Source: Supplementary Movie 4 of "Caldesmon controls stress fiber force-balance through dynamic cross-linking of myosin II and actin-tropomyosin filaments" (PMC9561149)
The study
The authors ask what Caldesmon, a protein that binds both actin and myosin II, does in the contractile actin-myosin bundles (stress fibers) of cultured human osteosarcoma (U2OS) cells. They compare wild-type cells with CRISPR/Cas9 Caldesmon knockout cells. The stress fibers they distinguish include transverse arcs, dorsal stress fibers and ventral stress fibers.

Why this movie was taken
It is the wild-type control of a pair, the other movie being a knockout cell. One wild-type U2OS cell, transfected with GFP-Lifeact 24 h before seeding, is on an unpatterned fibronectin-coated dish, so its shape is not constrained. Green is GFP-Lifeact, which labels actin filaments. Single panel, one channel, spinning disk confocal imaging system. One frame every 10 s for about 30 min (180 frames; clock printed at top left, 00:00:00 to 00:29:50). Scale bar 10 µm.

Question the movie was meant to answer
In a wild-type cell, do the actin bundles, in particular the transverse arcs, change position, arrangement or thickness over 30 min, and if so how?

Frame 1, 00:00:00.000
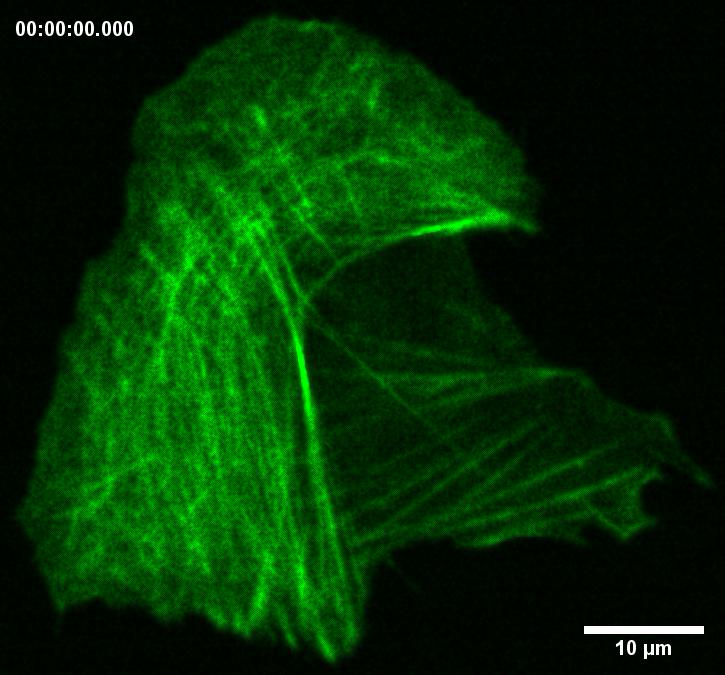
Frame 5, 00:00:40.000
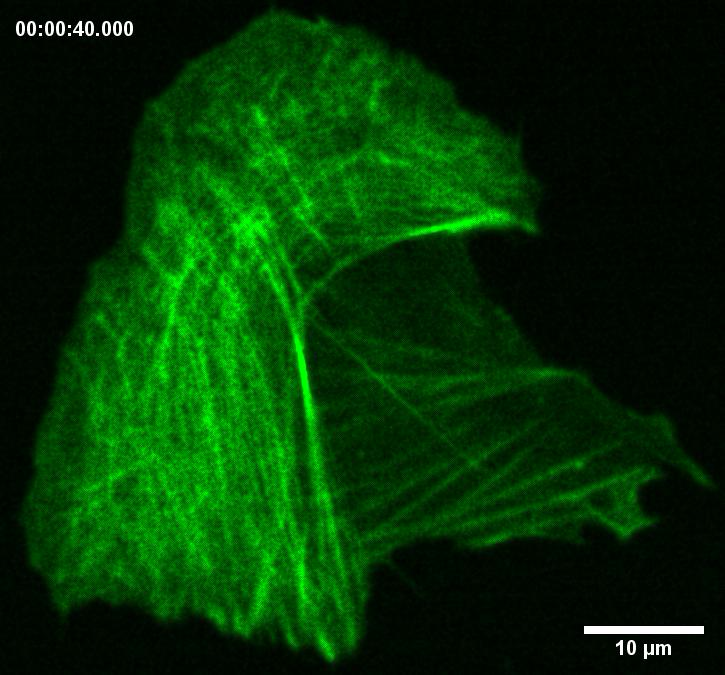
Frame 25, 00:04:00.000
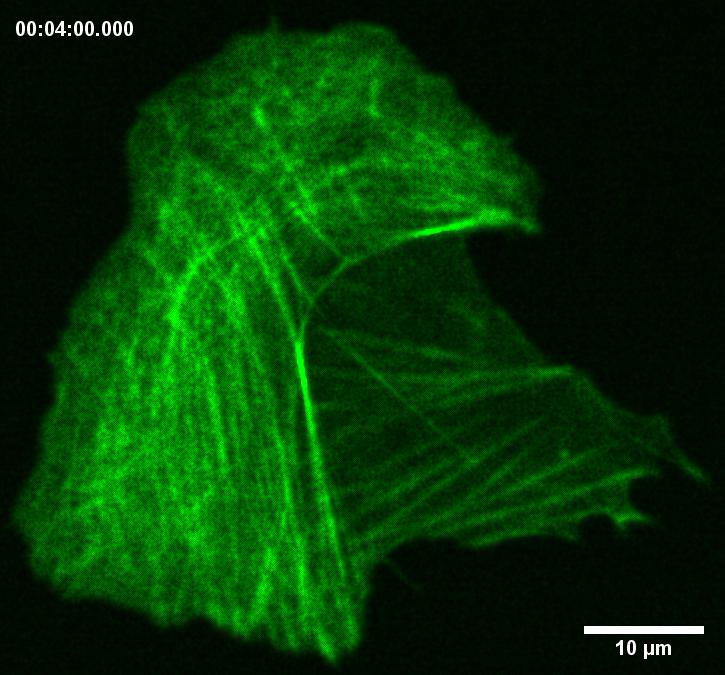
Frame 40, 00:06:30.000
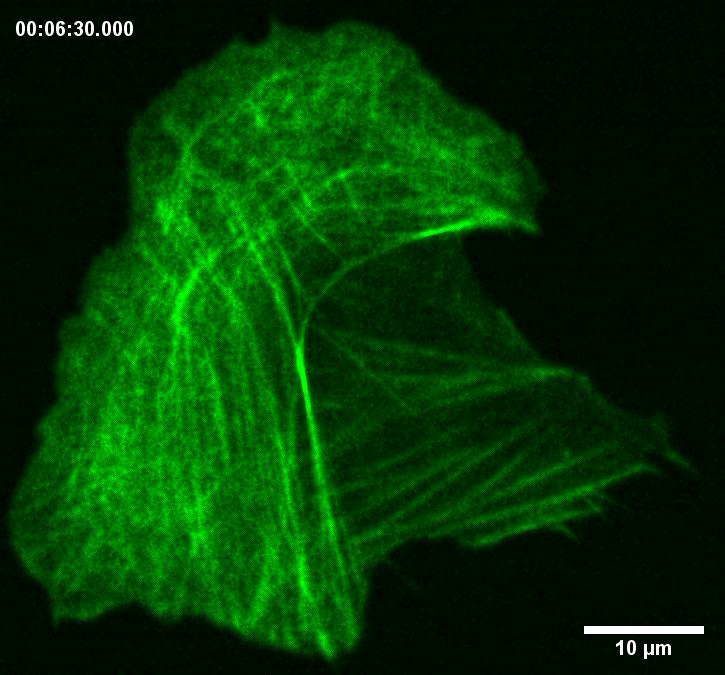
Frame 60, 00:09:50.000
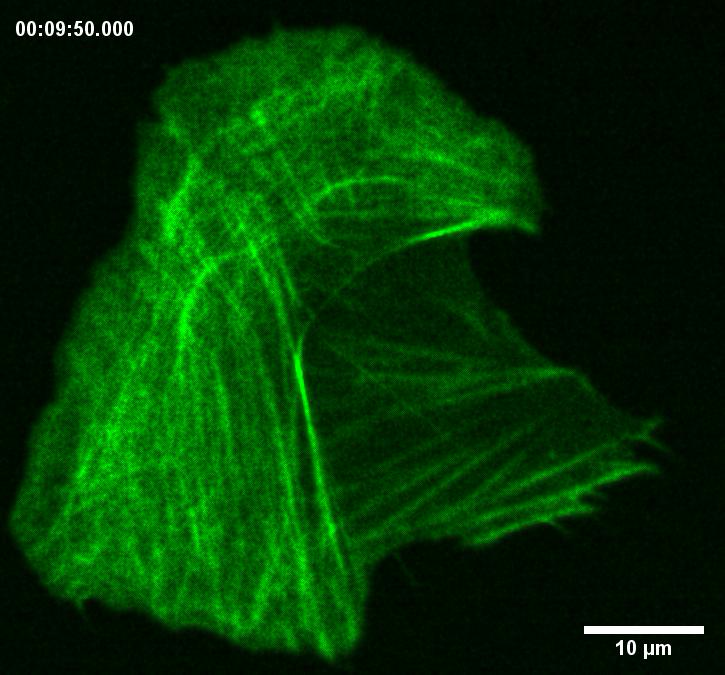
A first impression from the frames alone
Arcs flow toward the thick inner bundle, but that bundle weakens instead of thickening. Seen: arcs drift toward a nearly stationary inner bundle for 30 min, yet that bundle becomes thinner and dimmer, and the inner lower lamella empties into sparse fibers and dark patches (clear from about frame 103). The notes report little whole-cell dimming but loss of almost half the signal in this region. Established: arc fusion is expected to feed thicker inner bundles. Inference: arcs here may be disassembled before or during arrival, so the inner border would act as a sink and flow would not equal maturation. Change of focus or arcs rising dorsally could mimic the loss.

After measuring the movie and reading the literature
Inner actin zone empties although arcs flow in
In this one normal cell, thin actin bundles creep inward for 30 minutes, yet the zone they enter loses about a third of its actin signal and the upper half of the thick bundle at its border fades, because local signal loss exceeds inflow, the bundle splits at a moving fork, and most incoming bundles never reach it.

In crawling U2OS cells thin contractile arcs drift inward and are expected to merge into thick bundles. The first reader saw arcs approach a thick inner bundle that nevertheless weakened, and proposed that arcs are disassembled on the way. That cause cannot be tested here: there is one focal plane and one label.

The observation holds in the one cell filmed. The inner lower zone loses 45% of its signal, and 33-37% against the whole cell or the tail, gradually, with no step at frame 103. The upper half of the bundle loses 53-65% after normalisation, the middle about 15%, while the bottom end brightens almost twofold and falls back. Dimming is clear; thinning is not, as the width does not fall steadily.

Why the bundle fails to thicken is fairly plain. It is a junction of strands, and the fork where they join moves down it at about 0.36 um/min, leaving separate strands. Flow nearly stops beside it, and on three lines the main incoming strand ends 1.3-1.7 um short. Fusion was hardly put to the test; one weak strand joined with no gain.

The emptying is a separate fact. A balance of flow through all four sides gives a net loss of 5.0, 4.2 and 2.3 %/min in successive thirds while flow brings signal in; synthetic movies with no loss and with 3 %/min loss returned 0.01 and 2.76. Soluble or hazy signal may inflate the inflow; without any flow the fall is still 1.3-2.4 %/min. The outer box also shows loss (1.2-3.6 %/min) yet does not empty, so the inner border is not a special sink.

In other movies, the wild-type cell on a circle shows loss in 8 of 8 box-epochs (0.7-2.4 %/min), but matched by inflow, so it does not empty, and its ring gains at some angles. A second wild-type cell shows mild inner loss with bundles that do not thicken, under strong bleaching. The unpatterned knockout is near balance and keeps its inner zone; the circular knockout is mixed. With one cell each, no genotype claim follows.

The simplest reading, inferred, is small net disassembly in a network with a turnover half-life of about a minute (PMC4714978), outrunning inflow here. Arcs rising out of the section remain a real rival, though fine contrast is steady. The paper enlarges this cell only over the upper-left arcs for 9 min and does not report the loss. This is a caution that inward flow need not mean bundle growth, probably a new case of known turnover. Z-stacks and photoactivated actin would decide.

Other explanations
1. Arcs rise out of the confocal section near the thicker cell body (0.25). For: arcs are known to be dorsal; a dark rounded area, probably the nucleus, advances under the arcs in Movie 8. Against: fine contrast steady, and a fixed slope would give a steady profile. Not excluded.
2. Bleaching or display alone (0.03): cell -15%, tail -19%, zone -45%.
3. Movement within the plane (0.07): weakened by the four-sided balance, which finds net inflow, not outflow. Signal does rise in the lower and upper left, but upstream; exchange through soluble actin is possible.
4. Soluble or hazy signal inflates the apparent inflow (part of 0.1): even with no flow at all the zone falls 1.3-2.4 %/min, so a loss remains but its rate could be half.
5. Arcs fuse and thicken the bundle: refuted for the upper half; the bottom end brightens for a time.
6. Inner border as a special sink (0.07): loss is spread over x104-296, and only one weak strand joined.

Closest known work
PMC4714978 (passages opened), nearest: U2OS arcs fuse into thick bundles; fibers not under tension are disassembled by ADF/cofilin; upkeep is a balance of assembly and tension-sensitive disassembly, turnover half-life about 1 min. Same: fits a fading bundle. Differs: there the fibers lost are non-contractile dorsal ones, contractile arcs being protected. Left as new: only a measured case, in one cell, of signal loss exceeding arc inflow, and a bundle splitting at a moving fork.
PMC7877910 (passages opened): arc route to ventral fibers, transient cortical fibers; no such balance. PMC6281606 (passages opened): breakage by tug-of-war without calponin-3; controls flow smoothly. PMC11335285 (passages opened): arc fusion needs LUZP1. PMC9142150 (passages opened): nothing matching. PMC3281045 (abstract only): depolymerization distributed through the growth-cone peripheral domain during flow.

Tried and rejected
Step at frame 103: decline is gradual. Simple defocus: contrast steady. Bleaching alone: zone falls far more than either reference. Whole-bundle thinning: lower end brightens for a time, width not monotonic. Special sink at the border: outer box loses too. One-sided balance replaced by the four-sided one, which raised the loss estimate. General wild-type rule: not supported, WT circle does not empty. Genotype difference: lower loss in KO boxes could follow simply from slower flow, one cell per condition, so not claimed. The bundle measurement can show gains (Movie 6; lower end here).

